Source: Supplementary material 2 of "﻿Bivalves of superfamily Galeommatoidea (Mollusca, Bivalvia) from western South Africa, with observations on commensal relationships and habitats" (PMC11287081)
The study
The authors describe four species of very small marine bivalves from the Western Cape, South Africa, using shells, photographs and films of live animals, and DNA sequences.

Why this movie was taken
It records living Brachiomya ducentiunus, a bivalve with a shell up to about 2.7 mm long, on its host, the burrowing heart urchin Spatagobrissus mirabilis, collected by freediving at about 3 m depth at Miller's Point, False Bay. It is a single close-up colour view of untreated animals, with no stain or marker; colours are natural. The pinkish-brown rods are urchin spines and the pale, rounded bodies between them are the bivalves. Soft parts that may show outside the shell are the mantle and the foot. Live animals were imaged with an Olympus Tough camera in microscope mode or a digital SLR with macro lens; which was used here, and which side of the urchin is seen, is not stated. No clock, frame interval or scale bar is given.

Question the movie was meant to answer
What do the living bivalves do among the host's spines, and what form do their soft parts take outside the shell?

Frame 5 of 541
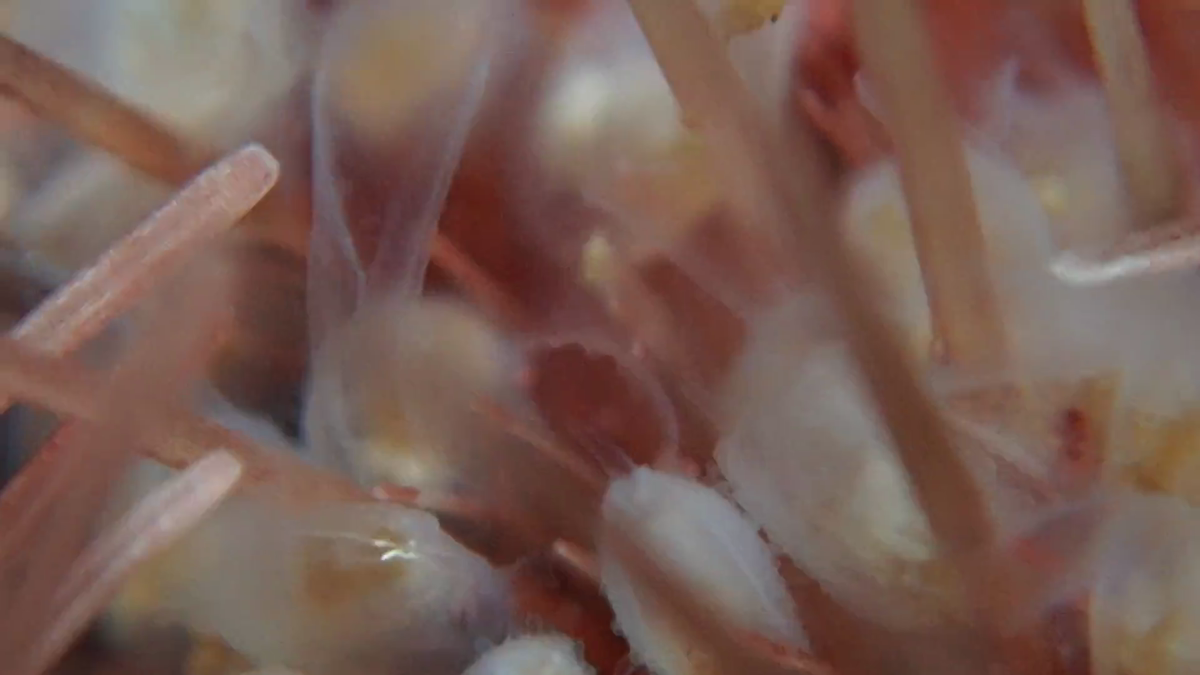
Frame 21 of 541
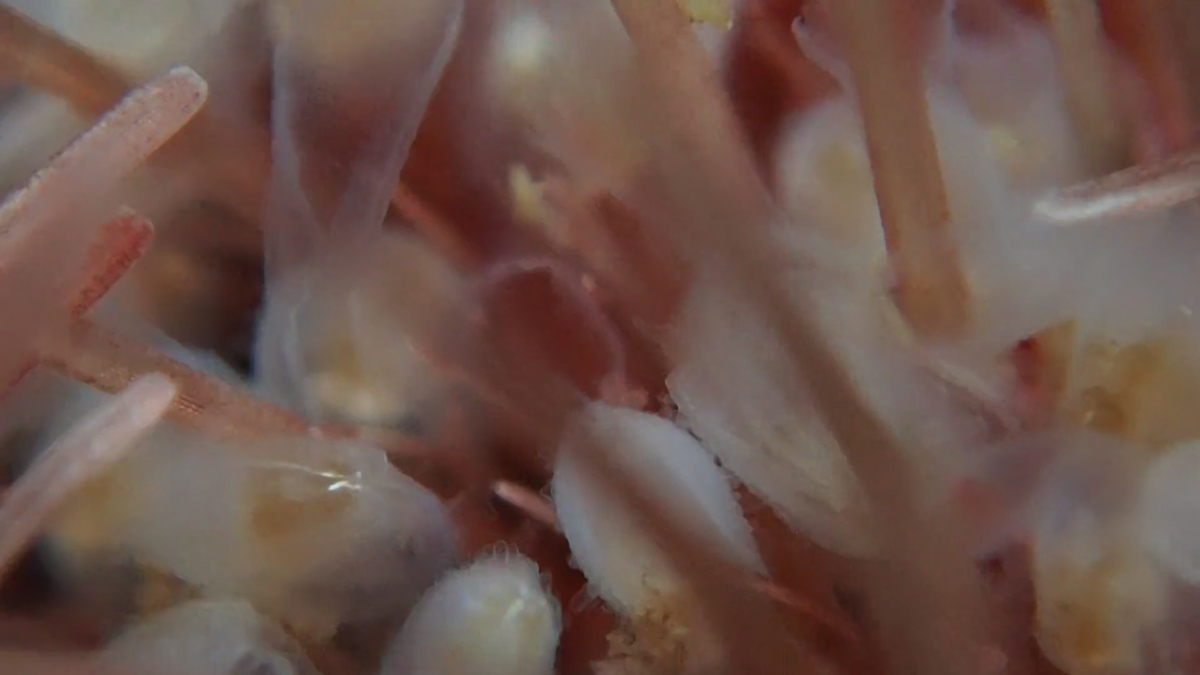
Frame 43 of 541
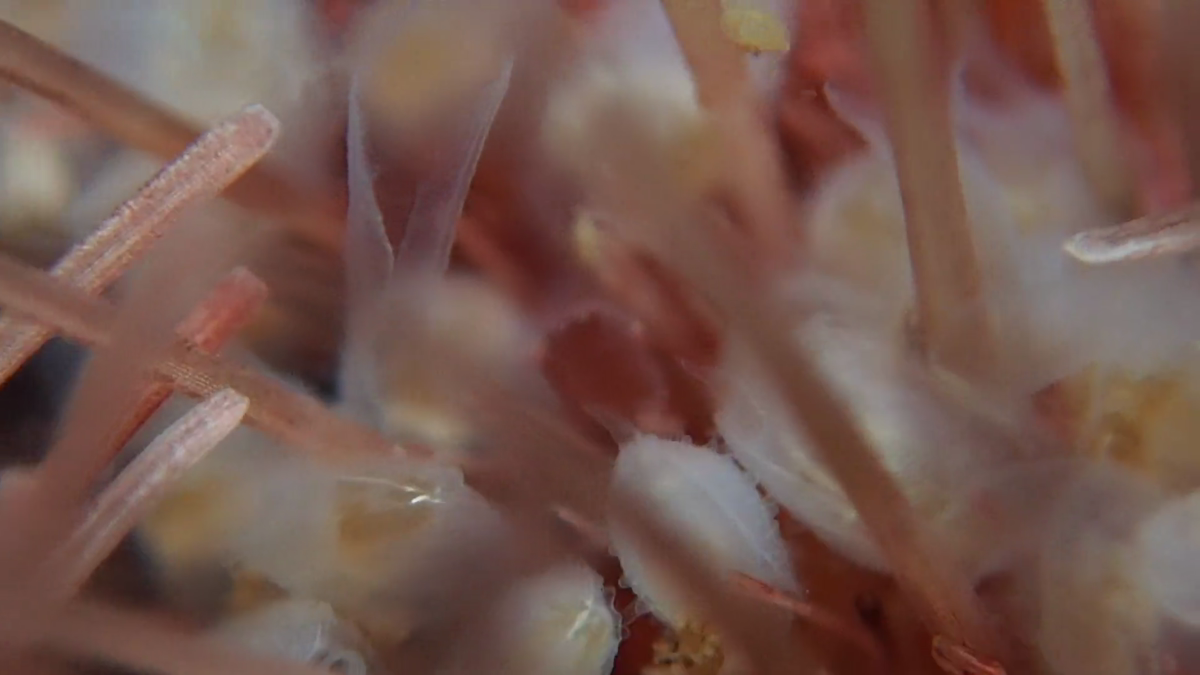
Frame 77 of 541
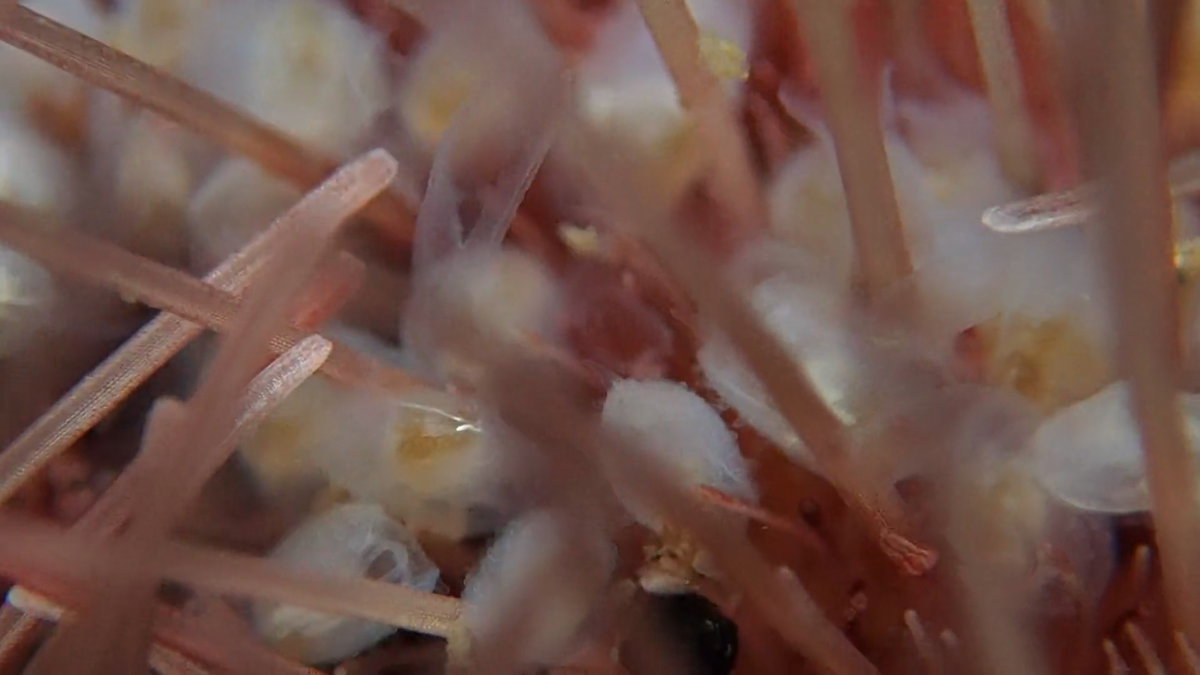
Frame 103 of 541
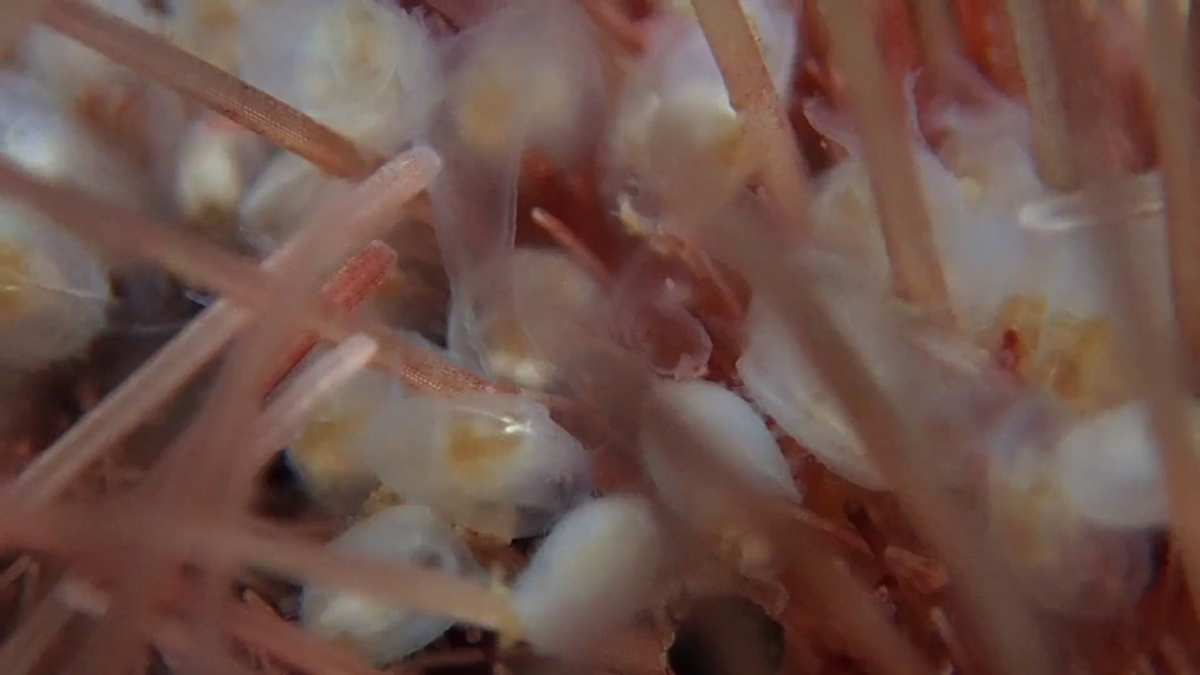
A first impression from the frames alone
A membrane about as long as a bivalve body stands free as a gutter or funnel, and its owner is unresolved. Seen: two crisp free edges converge downward (5-77), stand as two separate tapering points with a gap (217-267), and later look like a smooth stalk continuous with the balloon-like border of the upper body (433-541). The sleeve never visibly withdraws. Inference: it is an extended mantle, either an incompletely fused inhalant gutter of the lower animal reaching above its neighbours, or a drawn-out mantle tube of the upper animal directed toward the host. These imply opposite water paths. The notes favoured the lower owner, but the late frames keep the upper owner open. A membrane this long relative to the body would be a notable living feature for such a tiny bivalve.

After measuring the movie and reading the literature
Long clear mantle hood of a tiny clam
The clear sleeve among the urchin spines is a real soft part of a tiny clam, most likely the stretched front mantle hood ("cowl") of the lower animal; the paper already names it, shows it in two figure panels and chose this film to show it.

Brachiomya ducentiunus is a clam under 3 mm long that crawls among the spines of a burrowing heart urchin. The first reader noticed a transparent sleeve about as long as a body and could not say which clam owned it.

What could not be tested comes first. There is no calibration, so no true depth; the animals' own movement is not separated from the camera's; and no flow is visible. Everything below concerns one sleeve in one film.

The sleeve is real: it is in all of about 25 frames inspected between 5 and 541, as a thin membrane with two crisp edges. In frame 247 about 176 px is exposed and about 299 px reaches the base, against about 260 px for a neighbouring clam. "About as long as a body" is fair.

The lower clam probably owns it, at about 85%. The pale base runs onto its left flank early on (5 of 5 frames examined), and the left edge still wraps round it at 448-463, where the first reader was undecided. In six frames the base held its place beside the lower clam's white spot (SD 0.03 of a body width) better than beside the upper clam's centre (0.07). A fitted edge, read at two fixed heights in fourteen frames, swung twice as much over the upper clam high up (SD 0.16) as low down (0.08). A hood rooted below and rising past the upper clam would do this. At 494 and 541 the upper clam is wider than, and offset from, the sleeve, so the "stalk" look is an overlap.

Some evidence does not help. The outline looks continuous with the upper clam at 433-448. The sleeve edge is sharper than both bodies, so focus does not choose between them. Automatic tracking failed. A foreground spine hides the base in 494 and 510.

The paper already has the structure. It describes an anterior cowl, serrate at its end, that "can be greatly extended", citing Fig. 2E, F and this film, whose title says it highlights the "elongated and serrated cowl". Fig. 2E, F show this same sleeve and Fig. 2D the cowl on an isolated clam; Fig. 1 shows only preserved shells. One neighbour here shows a similar ring end-on. The other two films show a different species.

What is added is small: a likely owner and a rough length. A snorkel role above crowded neighbours is untested.

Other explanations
Drawn-out mantle tube of the UPPER animal directed at the host: about 10%. For: continuous-looking outline at 433-448; no calibrated depth. Against: free tips in front of that body at 217-309; the part nearest it slides most; body wider than and offset from the sleeve at 494 and 541; left edge continues round the lower body at 448-463.
Cowl of a third, hidden animal: about 4%. For: crowding, and sharpness matching neither body. Against: pale base continuous with the lower body's flank.
Mucus, host tube foot or debris: about 1%. Against: stable paired edges, serrate margin, matching cowl in Fig. 2D, authors' label.
Within the main reading, posterior exhalant siphon instead of anterior cowl: under 5%. For: the lower shell's orientation is not certain. Against: the genus has a smaller exhalant siphon and the authors call the long structure in this film the cowl.
Optical artefact: negligible; it persists through changes of focus and zoom.

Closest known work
PMC11287081 (opened, the source) is the nearest: same species, film and structure, named the cowl. Left as new: only which animal in the film owns it (likely) and a rough length ratio from one frame.
PMC3713335 (opened, passages): Waldo arthuri, another heart-urchin commensal; reflected mantle, long tentacles, trumpet-shaped posterior exhalant siphon, anterior end thin and non-papillate with no long cowl described.
PMC9836502 (opened, passages): Cymatioa cooki, seen with a tentaculate inhalant siphon extended into a burrow; no urchin host.
PMC3532221 (opened, passages): figures Scintillona stigmatica on the heart urchin Brissus (from knowledge, now in Brachiomya); no mantle detail in the passages read.
Jespersen et al. 2004, cited by the source for Brachiomya, was not read.

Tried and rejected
Automatic template tracking failed: the upper-body seed sat on the sleeve edge and the right-edge seed locked on the pink spine tip. The first edge reading (range 0.68) mixed heights along a slanted edge and is replaced by the fixed-height fit (0.57). The pink spine tip as a depth reference was inconclusive (offset -0.54 to 0.07). Focus as an owner test failed: the sleeve edge was far sharper than both bodies. Full stereo was not run: no calibration, and the animals may move. Searches found no closer description.

